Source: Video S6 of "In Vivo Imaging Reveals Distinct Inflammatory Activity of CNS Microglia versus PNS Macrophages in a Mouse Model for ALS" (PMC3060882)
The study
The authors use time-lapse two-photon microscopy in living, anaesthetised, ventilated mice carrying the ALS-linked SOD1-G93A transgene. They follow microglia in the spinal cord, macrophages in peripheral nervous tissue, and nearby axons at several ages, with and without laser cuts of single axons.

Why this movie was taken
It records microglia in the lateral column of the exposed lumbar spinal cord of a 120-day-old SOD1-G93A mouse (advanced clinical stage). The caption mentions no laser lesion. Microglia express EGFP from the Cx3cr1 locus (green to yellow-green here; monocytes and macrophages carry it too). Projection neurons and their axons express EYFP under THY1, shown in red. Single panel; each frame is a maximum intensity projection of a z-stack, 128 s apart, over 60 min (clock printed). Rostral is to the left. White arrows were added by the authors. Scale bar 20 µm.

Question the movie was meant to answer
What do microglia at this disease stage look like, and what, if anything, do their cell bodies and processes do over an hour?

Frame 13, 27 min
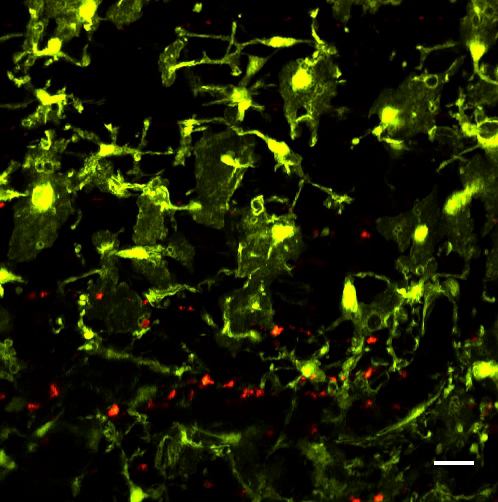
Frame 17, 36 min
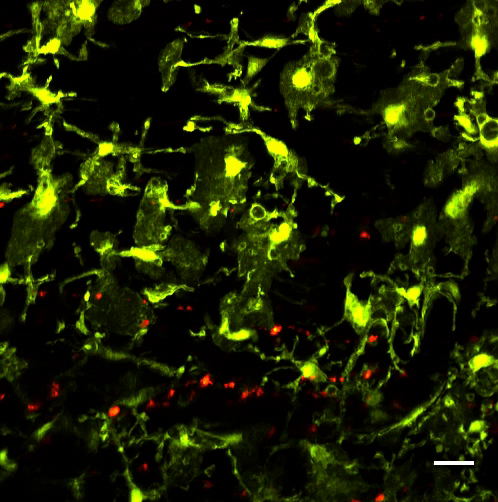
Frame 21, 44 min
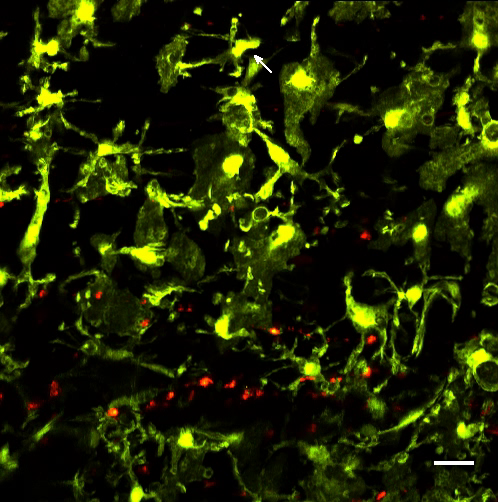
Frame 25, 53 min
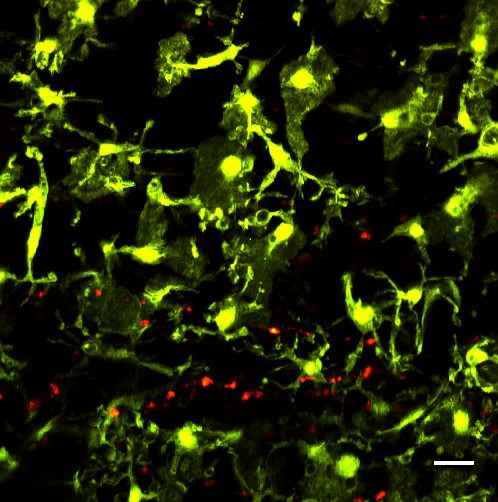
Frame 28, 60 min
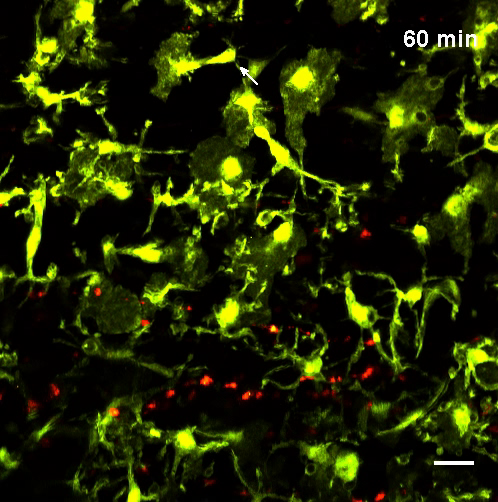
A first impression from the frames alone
A process end beside a bright EYFP bead turns into a bushy tangle after about 38 min. Seen: from 0 min a single thin EGFP process ends beside this bead and stays simple for over half an hour. From about 38–44 min its end becomes a branched, frilly tangle around the bead's position, which persists to 60 min. The bead stays in place and looks slightly more mixed with EGFP at some late times. The notes do not mention this. Inference: a delayed switch from quiet contact to local arborisation could be an engulfment attempt triggered by a change in the bead, such as exposed eat-me signals or ATP leakage. It could also be another cell moving in from a different depth.

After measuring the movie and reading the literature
Several microglia weave a mesh beside an axon bead
In the spinal cord of a mouse with advanced ALS-like disease, branches that seem to come from several immune cells gather over half an hour into one mesh beside, not centred on, a bright axon swelling, and across the field such gatherings are no more common at axon swellings than elsewhere.

Late in the disease of SOD1-G93A mice, spinal microglia become rounded and restless. The first reader saw one process end quietly beside a bright axonal bead and then burst into a tangle after 38 min, and suggested a delayed attempt to engulf it. What would decide this, single planes and markers of distress, is not available; contact and cause are therefore untested.

The tangle is real, as one event. EGFP beside the bead rises about threefold; part is a field-wide brightening of about 70%, but the gain survives scaling and a filter for thin structures, although that measure falls back in the last two frames.

The details differ from the note. The process has fine branches from the start. Build-up begins near 28 min. Other processes join from the right and a dim sheet from above; together they border dark round spaces. The gain is centred 11 µm from the bead, which sits on the rim.

Does the bead call the microglia? In favour, green over it rises fourfold, above 96% of random places, and near-bead gain ranks third of 35 lower-field beads. But a diffuse sheet crosses that spot in the projection; the bead shows no change before onset, though its core is saturated; it neither moves nor breaks up. Beads as a group gain no more than random places, by total EGFP (0.072 against 0.087), by thin structures (0.040 each), and in S5. This rules against a general rule, not against one special bead.

Is the event ordinary? Of 20 local gains in the field, about 5 look by eye like fine meshes or tufts, this one included; the other 4 lie at least 19 µm from any detected bead, and the rest are cell bodies or sheets. Among thin-structure peaks this is second of 21, so it is a strong example. Local gains also occur in S5 and not in control S1 before its lesion, where the detector does find the later laser response.

The best reading, about 65%, is the late-disease behaviour that the paper reports from this movie: spontaneous engulfing, 13.3 events per field per half hour against 1.75 in controls, and clustering. Its Fig 1H shows similar frilly cells around dark spaces. Cups and clusters are known at axotomised motoneurons too (PMC7250868). Open, at about 15%, is joint enclosure of something unlabelled beside the bead, resembling convergence on a laser wound in S2.

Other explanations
(1) This bead triggers its own engulfment, about 8%. For: four-fold green rise over the bead, above 96% of random positions; near-bead gain above 92-94% of random positions; third highest of 35. Against: centre 11 µm off; bead signal before onset unchanged (ratio 1.05, other beads' median 1.01; a check, weak because the core is saturated); no movement or break-up. Late unmixed bead signal falls to 0.80 (others' median 1.10), which would fit damage, but raw red rises, so over-subtraction of overlying green is likelier.
(2) Several cells enclosing an unlabelled object beside the bead, about 15%. For: dark rounded spaces enclosed from several sides; high thin-structure rank; resembles convergence on a laser wound in control S2. Against: no object visible; ring-shaped spaces also arise inside single cells. It can overlap with the main explanation.
(3) Projection overlap, focus or brightening, about 9% as sole cause. For: projected stacks up to 100 µm deep and unmixed colours, field EGFP up about 70%. Against: gain survives scaling and the thin-structure filter, axon signal rises only about 20% after frame 2. It may fully explain green over the bead.
(4) Light- or surgery-induced irritation, about 3%. No lesion-like autofluorescence at the site; no unimaged control.

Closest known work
Nearest: PMC3060882 (source; opened): same movie, same behaviour class (spontaneous engulfment, clusters); what is left is only this event's time course and the bead-versus-random test, which is negative. PMC7250868 (opened, passages): ex vivo mouse cord; microglia near axotomised motoneurons form frequent phagocytic cups and macroclusters on dying cells; same kind of behaviour, different injury, preparation and target. PMC9503817 (opened, passages): honeycomb network of joined macrophages on injured zebrafish brain, citing honeycomb/jellyfish microglia in injured mouse brain; similar mesh, but after deliberate injury and far larger. PMC3428282 (opened, keyword passages): same ALS model with methylene blue; nothing on spontaneous engulfment in those passages. PMC4553390 (abstract only): zebrafish microglia engulf laser-killed neurons. My searches found no paper on delayed arborisation at a single axonal bead, but the pixels do not establish that here.

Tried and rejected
Beads as preferred sites: S6 total EGFP (p = 0.75 raw, 0.69 scaled), S6 thin structures (equal), S5: no excess; the beads are clustered, not independent, and power is limited. Bead change before onset: not seen. Moving EYFP fragment: the faint red speck in the mesh is there early and its mean does not rise. Brightening as sole cause: rejected by scaling. My own first wording, '20 comparable gatherings', was too strong: viewing all 20 showed about 5 of this fine kind (one unblinded viewer). Per-field counts between movies depend on display scaling and on time spans that are not identical.

